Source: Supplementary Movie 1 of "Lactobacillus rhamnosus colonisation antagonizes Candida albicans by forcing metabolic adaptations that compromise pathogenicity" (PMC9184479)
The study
The authors combine metabolomics, metabolic modelling, gene expression and infection assays to study how the gut bacterium L. rhamnosus, cultured human intestinal epithelial cells and the fungus C. albicans interact. C. albicans can grow as rounded, budding yeast cells or as long filaments (hyphae).

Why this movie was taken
It is part of a screen in which single metabolites, chosen from the metabolomics, were added to C. albicans. Here the fungus is in Keratinocyte Basal Medium (KBM) with 50 mM cytosine, at 37 °C and 5% CO2; Supplementary Movie 2 is KBM alone. No bacteria or host cells are described as added. The strain is not stated for this movie (the wild type in the paper is SC5314). Single panel, brightfield, no fluorescent marker, one picture per hour; starting density 1 × 10^4 cells/ml. The movie description says 20 h, the methods 24 h; no clock is printed. Scale bar 50 µm.

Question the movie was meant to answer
How do the growth and cell shape of C. albicans develop over time with cytosine in the medium?

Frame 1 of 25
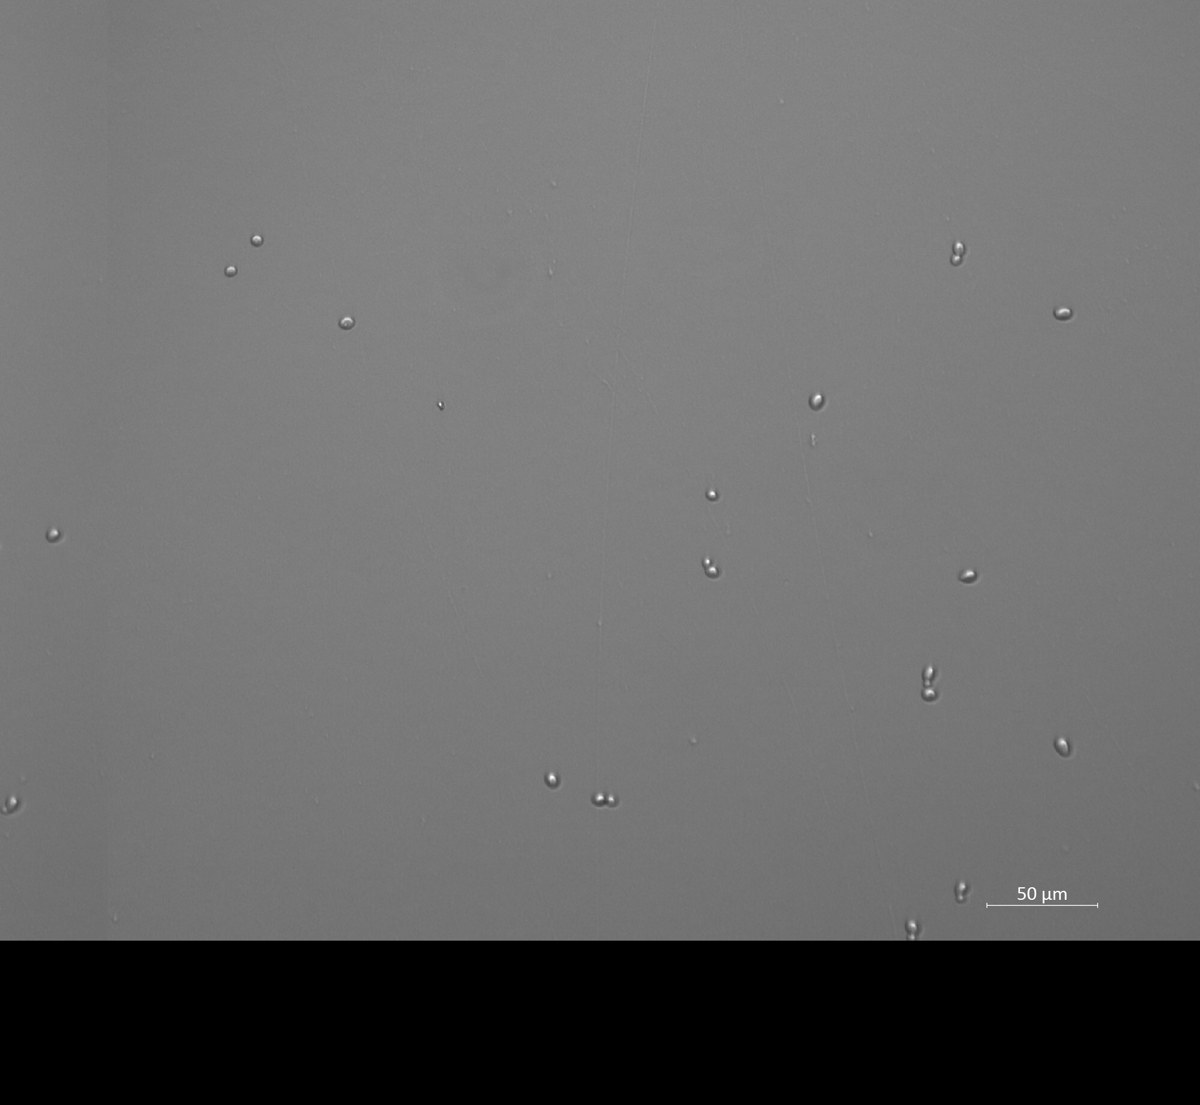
The system is a sparse population of *Candida albicans* yeast, which can divide by budding or switch to filamentous growth. In a budding yeast cell, polarised secretion and wall synthesis briefly target a bud site, then spread over the bud surface so that it rounds up. In a hypha, the same machinery stays focused at one tip and builds a long tube. From other work, 37 °C relieves Hsp90's restraint on Ras–cAMP–PKA signalling and CO2, as bicarbonate, stimulates the adenylyl cyclase Cyr1, so these conditions already favour filaments. Efg1 is a master regulator of the switch, although PKA phosphorylation of it, long thought to be the link, now appears dispensable (PMC12691644).

The movie asks how cytosine shifts that choice, and growth itself. *C. albicans* can import cytosine through a permease and deaminate it with Fca1 to uracil and ammonia, so it could feed pyrimidine salvage, supply nitrogen or alter pH; which of these matters cannot be seen here.

At the start, all recognisable cells are in the yeast form: around sixteen separate round or oval cells and mother–bud pairs, each cell mostly about 4–8 µm long, with no germ tubes. Several doublets show a constriction at the neck, so these cells had entered budding, probably in the preculture. One frame cannot show whether they are growing now.

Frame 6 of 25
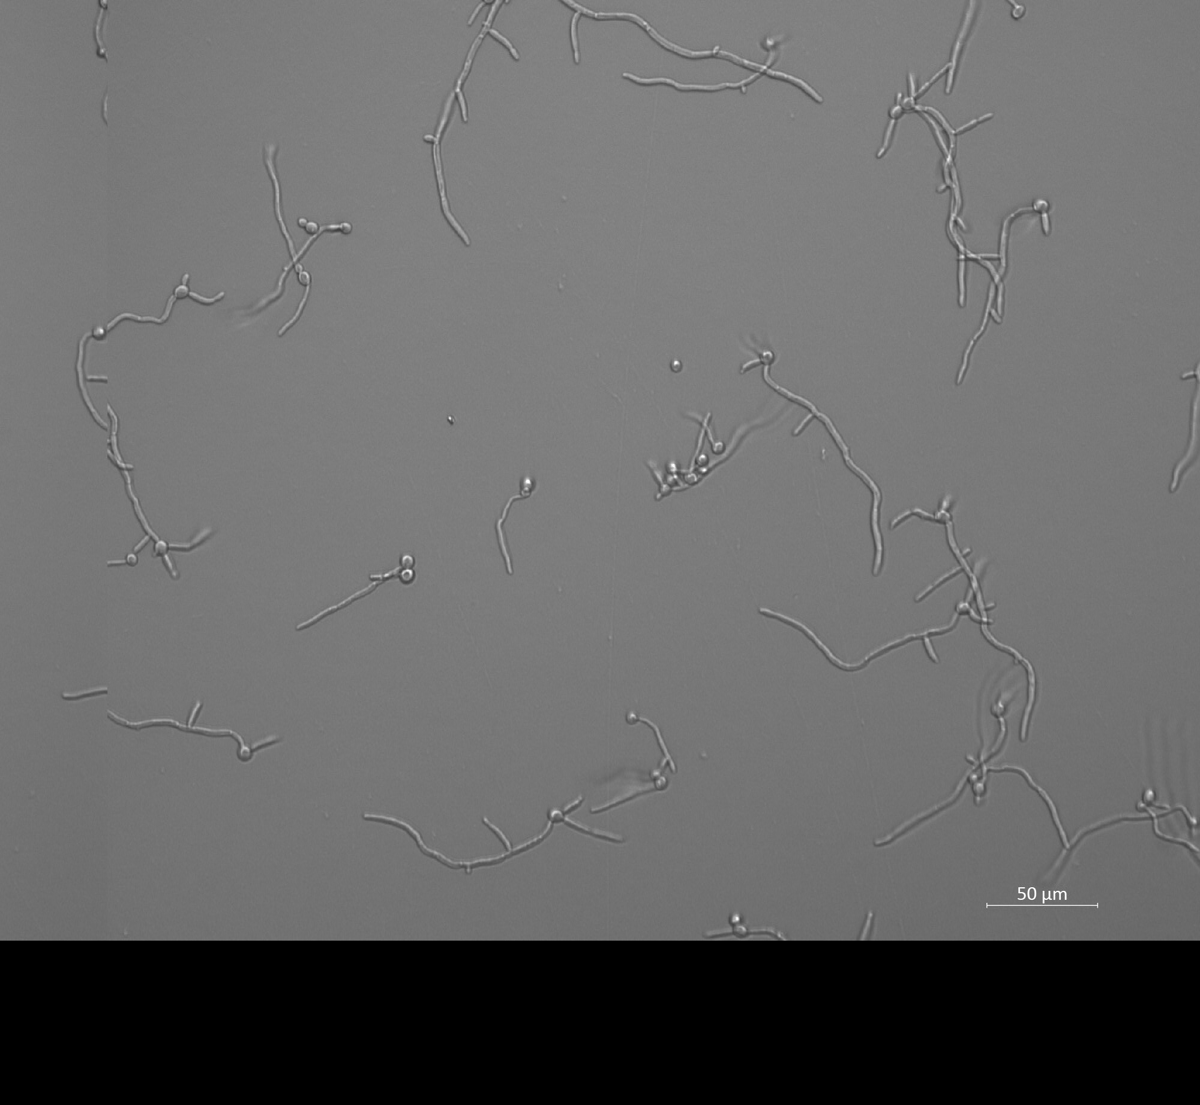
The population has left the yeast form and now grows as hyphae. Cells are still settling during the first hour, so those now on the surface lie at new sites. By one hour about 60% of the single cells and pairs carry a germ tube, and these then extend at their tips. One followable hypha gains about 20–25 µm per hour at a fairly steady rate, reaching roughly 115 µm. Its narrow, near-parallel sides fit secretion held at one tip by a Spitzenkörper, without bud-like rounding.

From about three hours mother cells send out second filaments, and by the fourth and fifth hours older hyphae branch behind their tips, so new growth sites form while the first tips keep extending. In other work, branches arise near septa, which I cannot map reliably here.

Round cells gather along one central hypha at about three hours, and several then germinate. Probably they drifted in and stuck through hyphal adhesins such as Als3, because no small lateral buds were seen first.

In KBM alone, about 60% of cells have also germinated by one hour, a followable tip gains about 20–28 µm per hour, and round cells collect along a hypha in the same way. At this stage cytosine therefore neither blocks nor clearly promotes filamentation, judged from one field of each.

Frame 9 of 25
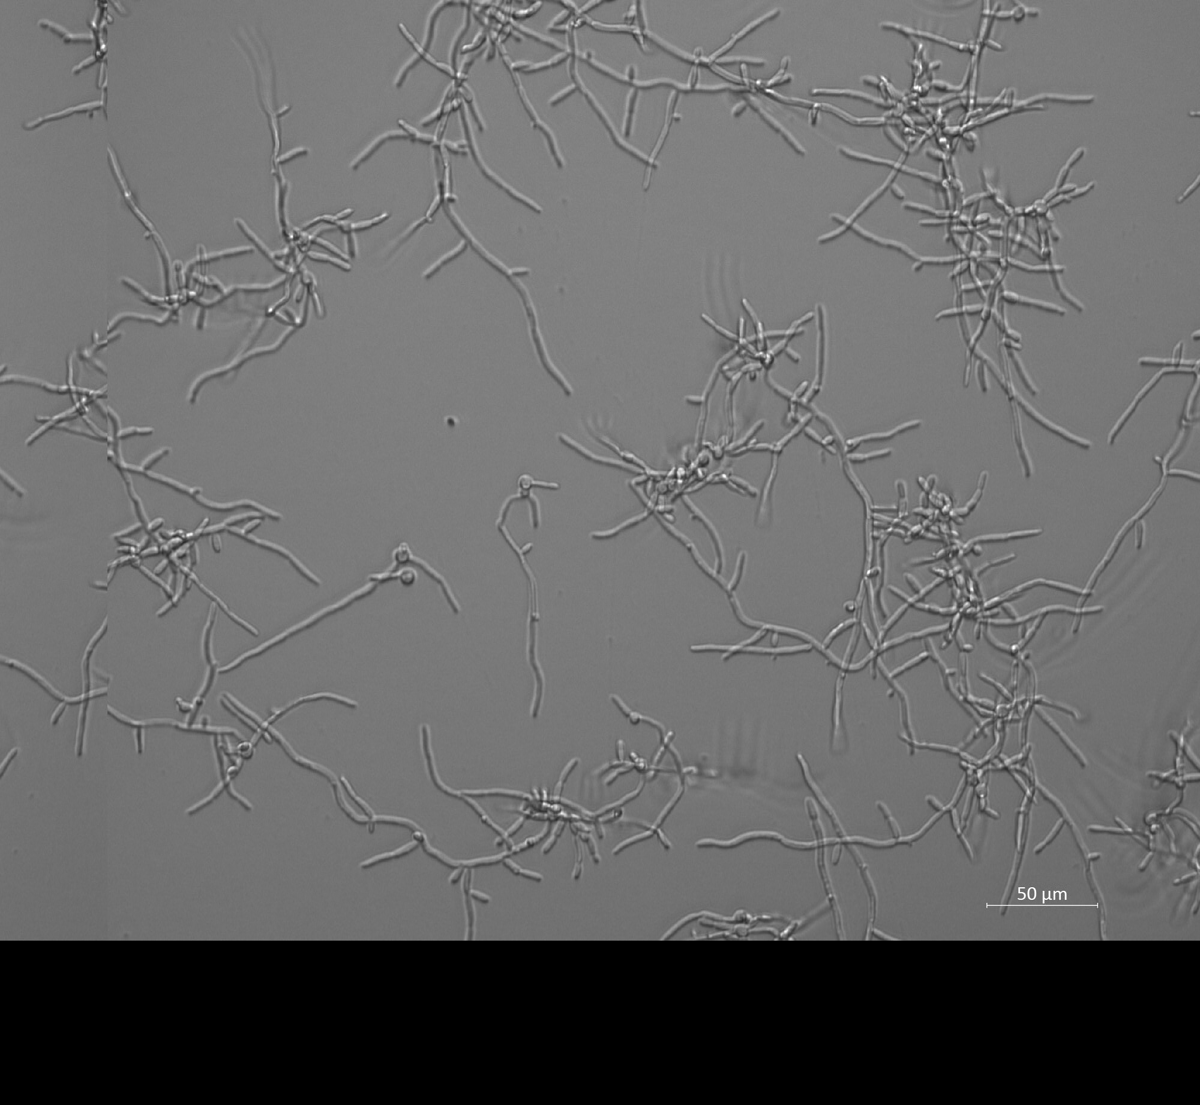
The population's growth is accelerating, mainly because it keeps adding tips. Two leading hyphae still advance about 18–28 µm per hour, as before, while branches appear along older segments and then branch themselves. Each new site needs its own Cdc42-directed secretion and wall synthesis, so three hours of sustained branching suggests that nutrients are not yet limiting.

Branching is densest around the mother cells and oldest hyphae. This fits other work in which subapical compartments stay vacuolated and arrested until they regain cytoplasm. The two more isolated germlings mostly lengthen and have few branches, but for different reasons. One germinated within the first hour, then lost one of two early tubes to arrest and lengthened the other at only about 10–15 µm per hour, so it is slow rather than late. The other arrived and germinated about an hour later, and its tip has now reached the leaders' speed.

Several young side shoots are spindle-shaped with pinched bases. They may be early branches or pseudohypha-like buds; septum position would help to tell. In KBM alone, side shoots of the same age are mostly even tubes, so these may be the first sign of a cytosine effect.

A free round cell, probably the same one throughout, moves to a hypha and stays there, supporting the earlier drift-and-stick idea. Neighbouring colonies now overlap, but crossing hyphae do not show fusion.

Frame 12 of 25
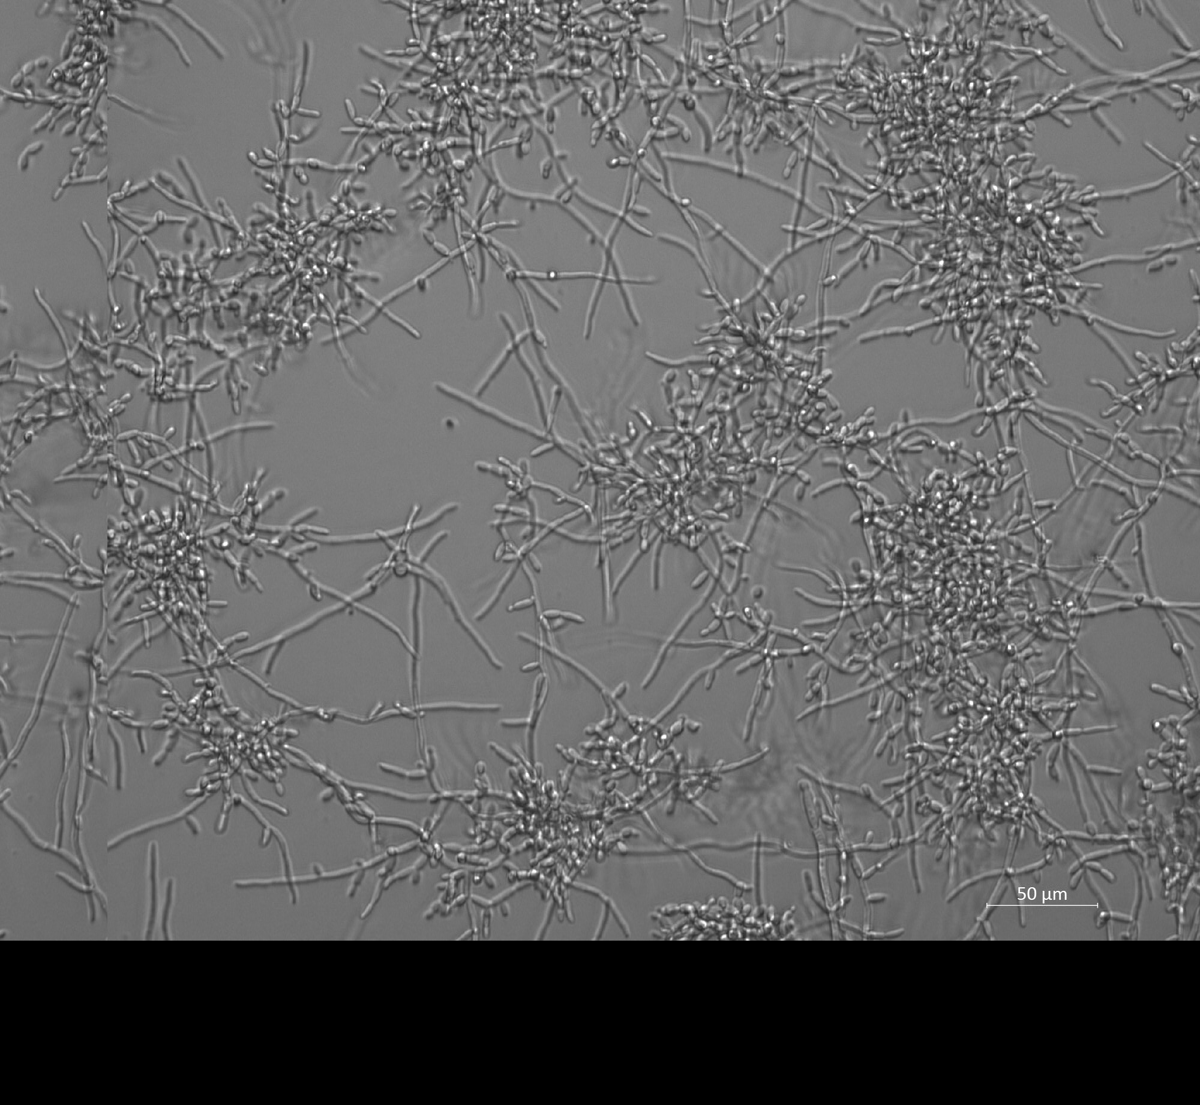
The colonies are now dividing growth between two forms: hyphal tips still extend outward, while the older interiors switch to making short oval cells. At nine hours most new side shoots are still filamentous. By ten hours plump cells with pinched bases line the older hyphae, and by eleven hours they pack the colony centres. Their shape fits lateral yeast, or short pseudohyphal cells, forming as secretion spreads over the bud instead of staying at one tip. This favours the budding reading of the earlier spindle-shaped shoots.

KBM alone takes a different course over these hours: its colonies are at least as crowded, yet their interiors keep making long tubular branches and show no packing of oval cells. Cytosine is therefore probably what makes the difference, although one field of each is thin evidence. Because hyphae at the edges keep growing in the same medium, position or compartment age must also matter. In other work, lateral yeast depend on Pes1, and returning Nrg1 accompanies their emergence (PMC8139900); how cytosine or its products would reach those regulators is unknown.

Few oval cells lie free in the gaps, so most seem attached or trapped. Piled-up cells prevent counting. The isolated germlings now send out more filaments, supporting a delay rather than an inability to branch.

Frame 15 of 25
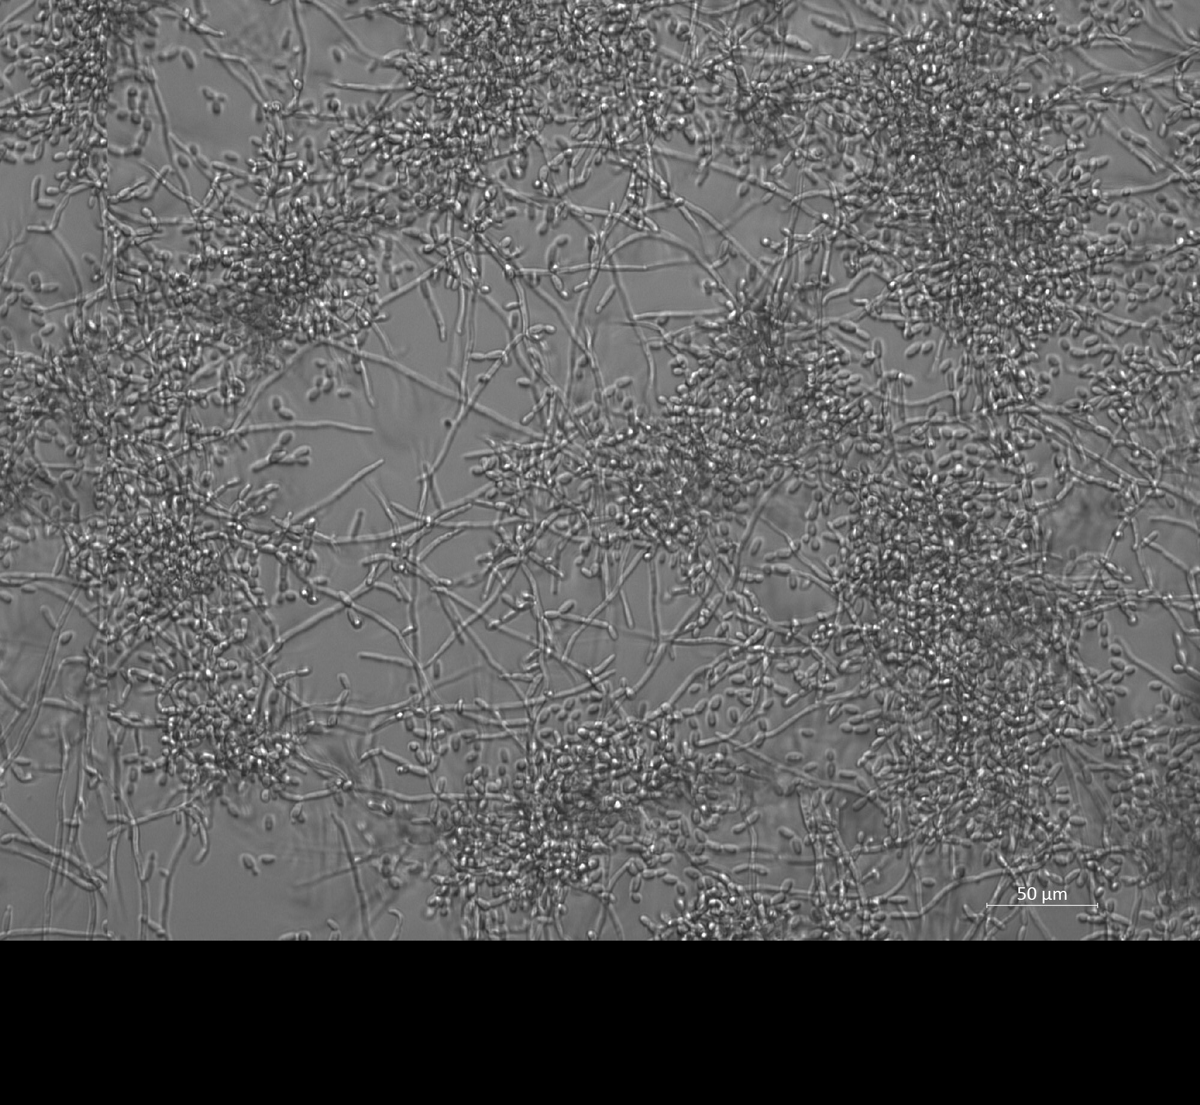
The colonies now release their yeast-form progeny as well as making it. A few oval cells lie in the gaps at twelve hours and many at thirteen. By fourteen hours they are scattered widely, singly or in pairs and small clusters, so cells that were held in the colonies are now separating from them. They are densest beside the crowded colonies, which fits local shedding after septum cleavage. In other work, the chitinase Cht3 helps daughter yeast separate (PMC12446338), whereas hyphal compartments stay joined. Some may instead have settled from layers above.

Most free cells show no germ tube, although most cells at the start of the culture germinated within an hour. Filament induction has probably weakened, but many cells have been free for only an hour or two. In KBM alone no such yeast appear by fourteen hours, although its starting cells lay more densely and its hyphae crowd the field. Crowding, with the farnesol it would bring, is therefore unlikely to be enough without cytosine or something made from it.

Hyphae still cross the open gaps; one tip gains roughly 15 µm per hour, slower than the earlier leaders, though a single tip cannot establish a general slowdown. Budding now dominates new growth, so biomass is still rising.

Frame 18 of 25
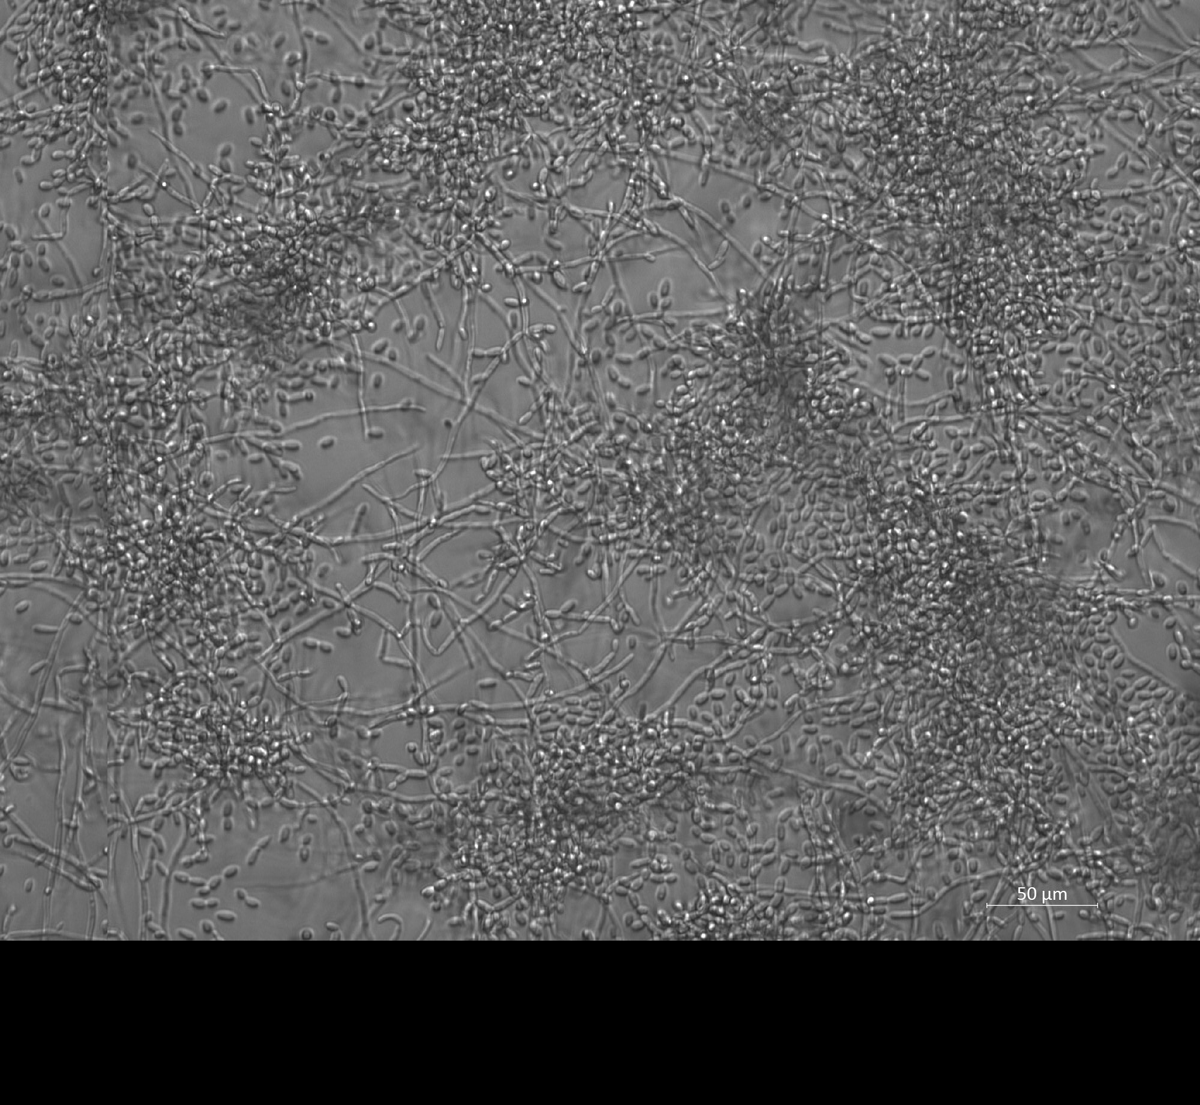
The population now grows mainly as yeast, and its free cells are filling the spaces between colonies. Between fourteen and seventeen hours a loose scatter beside the central and neighbouring colonies becomes a nearly continuous sheet of oval cells. Many lie in pairs, which fits continued budding, but shedding, drift and settling probably contribute, and individual cells cannot be followed between hourly frames.

Almost none of the free cells shows a clear germ tube, even after about three more hours. This strengthens the case for weakened filament induction, although turnover may keep many of them young. KBM alone still holds a hyphal mat with no such yeast, so the change goes with cytosine; whether it acts directly, through its breakdown products, or by altering spent medium or pH remains open.

Filaments persist and slow. A followable tip in the open gap gains only about 6–9 µm per hour, compared with roughly 20 µm or more for the early leaders. This part is not special to cytosine, because the hyphae in KBM alone have almost stopped by now. Some hyphal ends here carry oval cells, so budding may be replacing tip extension there, although passing yeast could have stuck. Continued accumulation argues against general growth arrest.

